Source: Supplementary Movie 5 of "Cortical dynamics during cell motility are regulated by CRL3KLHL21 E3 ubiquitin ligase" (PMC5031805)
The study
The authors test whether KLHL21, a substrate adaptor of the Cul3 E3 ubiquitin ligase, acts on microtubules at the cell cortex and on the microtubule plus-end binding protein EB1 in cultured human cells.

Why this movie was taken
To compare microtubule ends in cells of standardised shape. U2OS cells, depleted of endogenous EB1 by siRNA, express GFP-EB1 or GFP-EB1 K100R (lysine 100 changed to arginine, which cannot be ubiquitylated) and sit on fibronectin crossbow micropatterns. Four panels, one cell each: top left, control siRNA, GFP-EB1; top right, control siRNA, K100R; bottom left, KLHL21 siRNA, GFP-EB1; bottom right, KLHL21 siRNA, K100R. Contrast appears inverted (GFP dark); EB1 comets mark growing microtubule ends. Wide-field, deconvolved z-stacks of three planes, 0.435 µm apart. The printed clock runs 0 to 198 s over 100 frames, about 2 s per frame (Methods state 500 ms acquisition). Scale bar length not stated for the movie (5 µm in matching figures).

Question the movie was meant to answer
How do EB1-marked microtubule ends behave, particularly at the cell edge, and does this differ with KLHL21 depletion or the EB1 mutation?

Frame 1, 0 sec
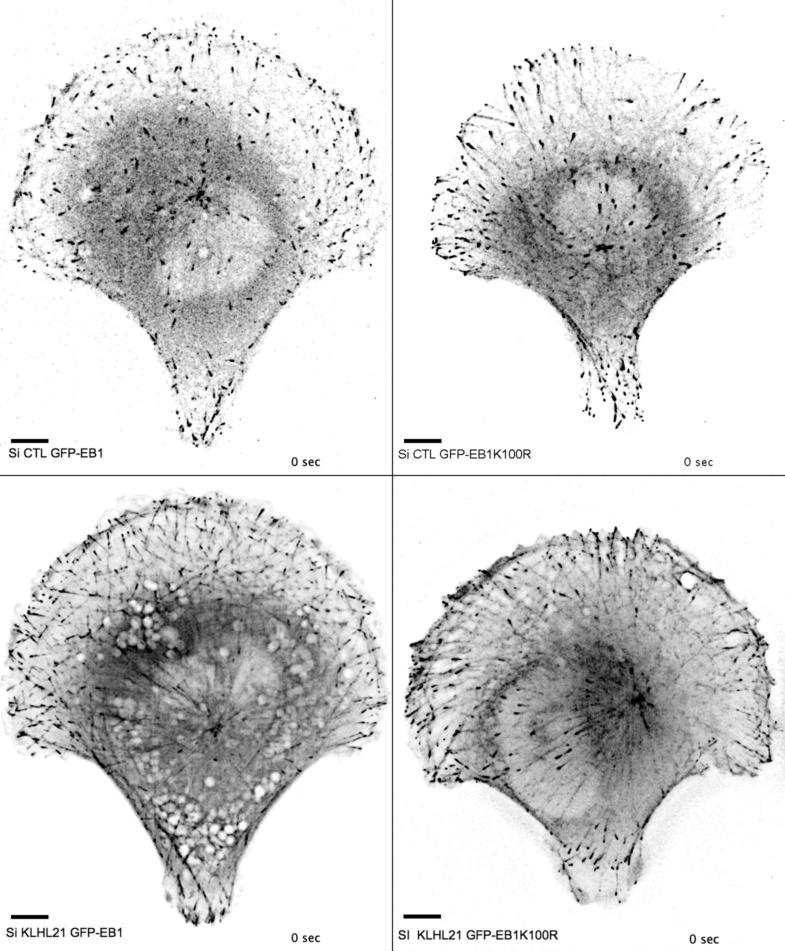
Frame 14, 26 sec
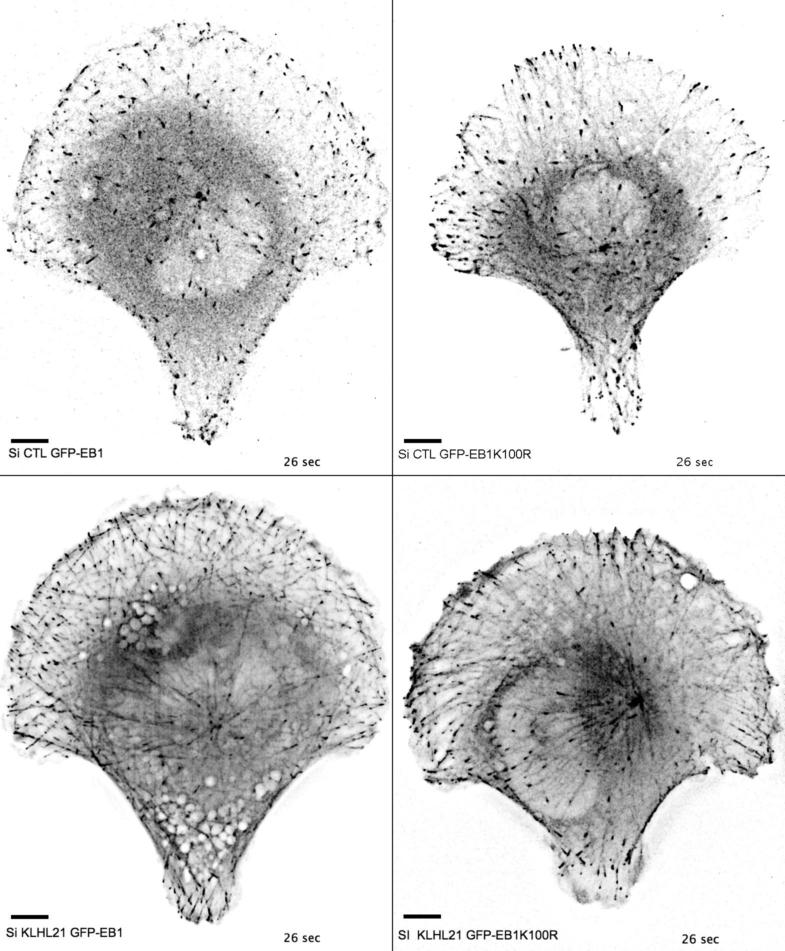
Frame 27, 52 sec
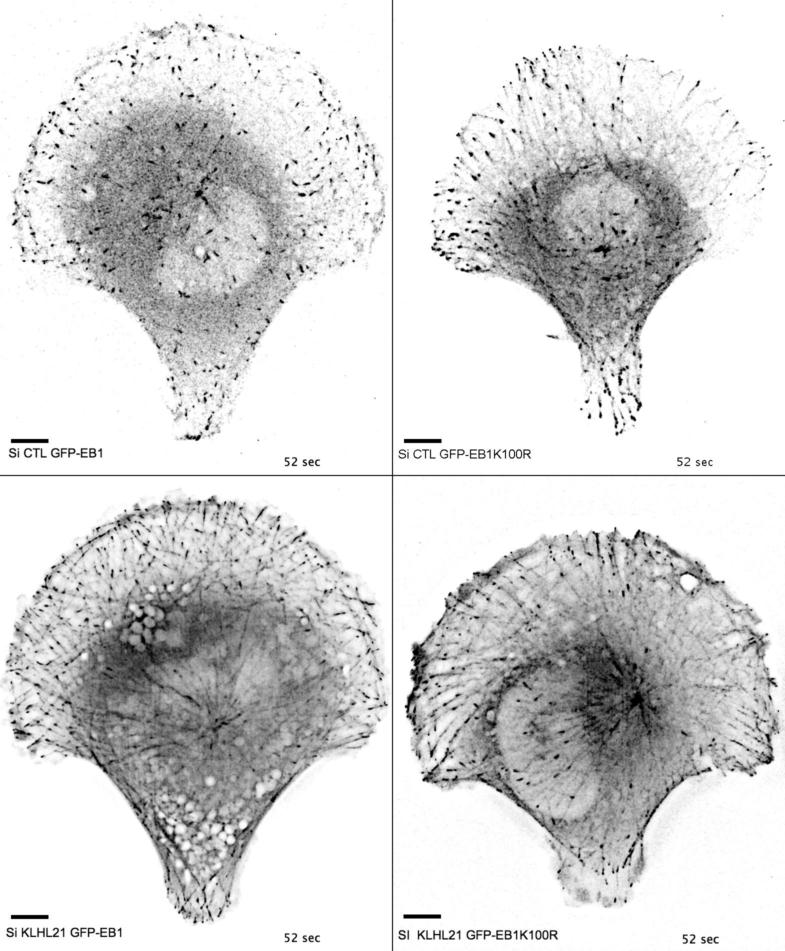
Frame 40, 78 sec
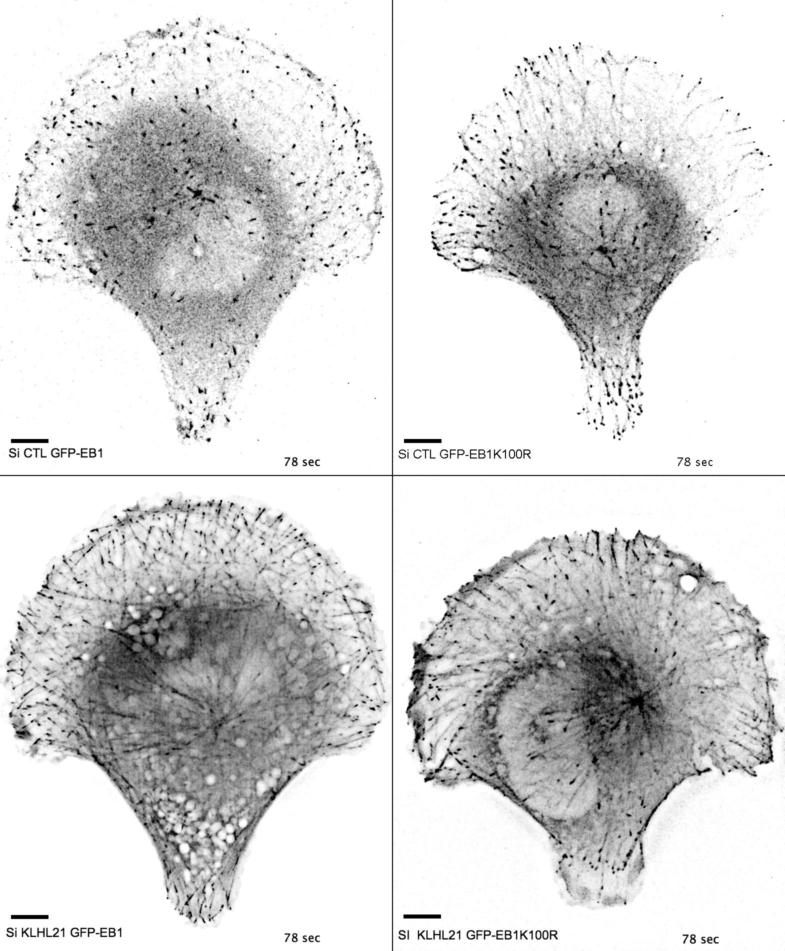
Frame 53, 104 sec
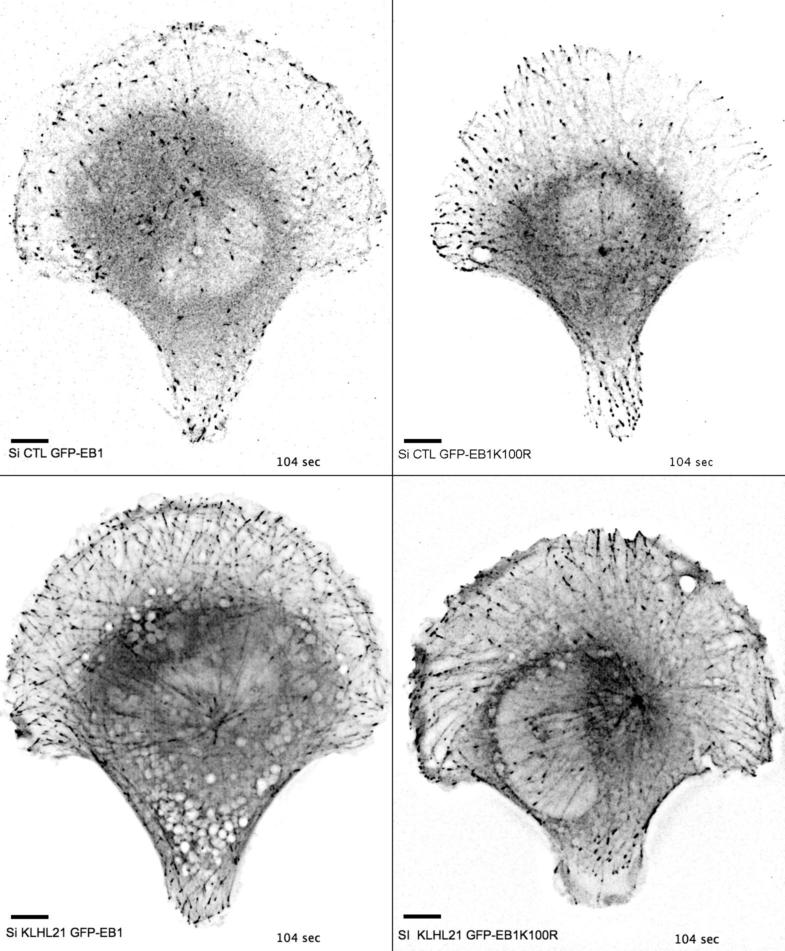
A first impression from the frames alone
K100R EB1 stays on microtubule ends that have stopped at the front cortex, although KLHL21 was not depleted. Seen: ends in the control K100R cell grow outward, stop at the margin and often keep EB1. About half of its edge spots are matched in the same place 10 s later, against about a quarter to a third in the control GFP-EB1 cell. Of ends followed to the front, 17 of 130 keep EB1 for 20 s or more, against 3 of 109. Spots farther inside move on in both cells. Known: EB1 normally leaves within seconds when growth stops. Inference: either these ends creep against the cortex and renew the EB1-binding cap, or EB1 release is slowed specifically at the cortex, where Cul3-KLHL21 may act. The restriction to the edge argues against a general change in comet decay. One cell each and unequal expression leave this open.

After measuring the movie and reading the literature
Mutant EB1 lingers at microtubule ends at edge
In one control-treated cell, microtubule ends carrying a non-ubiquitylatable EB1 keep it at the front edge about twice as long as ends in one cell carrying normal EB1; the source paper already plots this result.

What this movie cannot settle comes first: each condition is one cell, and neither EB1 exchange nor tubulin was imaged. It can show how long EB1 stays, not why.

Ends carrying non-ubiquitylatable EB1 do remain longer at the front margin. In the control K100R cell, ends that grow outward and stop near the edge keep their signal for 12.2 s on average, and 28 of 145 last 20 s or more; in the control wild-type cell the mean is 6.5 s, and 4 of 237 last that long. Resampling edge sectors keeps these apart (10.6-14.3 against 6.0-7.1 s). Threshold changes and added noise leave the gap. The reader's rematching figures are right but flattering: about 0.31 of spots in the crowded K100R edge match by chance, so the excess at 10 s is 0.21 against 0.15 (threshold 40).

Ends also meet the margin differently. Many wild-type ends run along it, while K100R ends mostly arrive head-on. I tested whether this explains the dwell, and it does not: among head-on arrivals alone, 16 of 86 K100R ends and 0 of 77 wild-type ends stay 20 s or more.

Several measurements count against a clean, edge-only retention effect. Total time near the edge, runs along it included, differs only about 1.4- to 1.5-fold. Growth inside the K100R cell is slower, and inner short-lag rematching is higher. Stopped ends creep outward at the same median rate in both cells, so creep neither supports nor excludes a renewed cap. New comets join some persistent spots, so re-arrival contributes to an uncounted extent. In Movie 8, another pair, mean stops are near equal and tangential runs are not reduced, although edge-resident spots live somewhat longer in K100R. Movies 9 and 11 were not usable.

The paper reports the finding directly. Its text cites this movie for increased stable K100R-positive microtubules at the cortex. Figure 5a shows the same cell, with contacts over 6 s rising from about 6% to about 28% under control siRNA in three experiments. Figure 6f gives a related result at KLHL21-positive cortex. EB3 loss in myoblasts (PMC1971230) and barrier contact in vitro (PMC6035287) are the nearest other results.

The observation is real and already published. The cause, slowed release or renewed binding, remains untested.

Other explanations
1. Geometry: ends meet the margin head-on in K100R and run along it in wild type. For: head-on arrivals 86 of 145 against 77 of 237, near-tangential 17 of 145 against 102 of 237; tangential runs 9-10% against 34-43%. Against: the dwell gap persists within each angle class, and Movie 8 shows no loss of tangential runs (39-53% K100R, 28-31% wild type). As main cause about 10%; it does lower fixed-position persistence in wild type.
2. Chance difference between two cells (size, ruffling, expression). For: one cell each, mixed Movie 8. Against: Fig. 5a, three experiments. About 15%.
3. Slower growth or comet decay throughout the K100R cell. For: slower inner growth, higher inner 2-s rematching. Against: inner stops close. About 10%.
4. Detection or brightness. Against: noise and threshold tests. About 5%.
Within the main account, slowed EB1 release against renewal by creep or re-arrival is undecided.

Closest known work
PMC5031805 (source, opened): same cell, same comparison, same result, larger sample; nothing is left as new in the finding. PMC1971230 (opened in passages): EB3 loss cuts cortical dwell of microtubule ends threefold and most keep growing after reaching the cortex; different protein and cell. PMC6035287 (opened in passages): at rigid barriers in vitro ends slide, stall or buckle, EB3 raises stalling, CLASP suppresses catastrophe; no K100R. A search for KLHL21-EB1 K100R cortex work returned only the source as relevant.

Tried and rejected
Approach geometry as the main cause of longer dwell, which my first draft favoured: the gap persists in each angle class. Low contrast of the wild-type panel: added noise did not remove the gap. Chance rematching from crowding: over half of the raw 10-s figure, not all. Creep as a K100R-specific feature: wild type has the same median. Movies 9 and 11 as replicates: HeLa cells overexpressing KLHL21, signal dimming, mask failed in Movie 9. A check failed on an import.

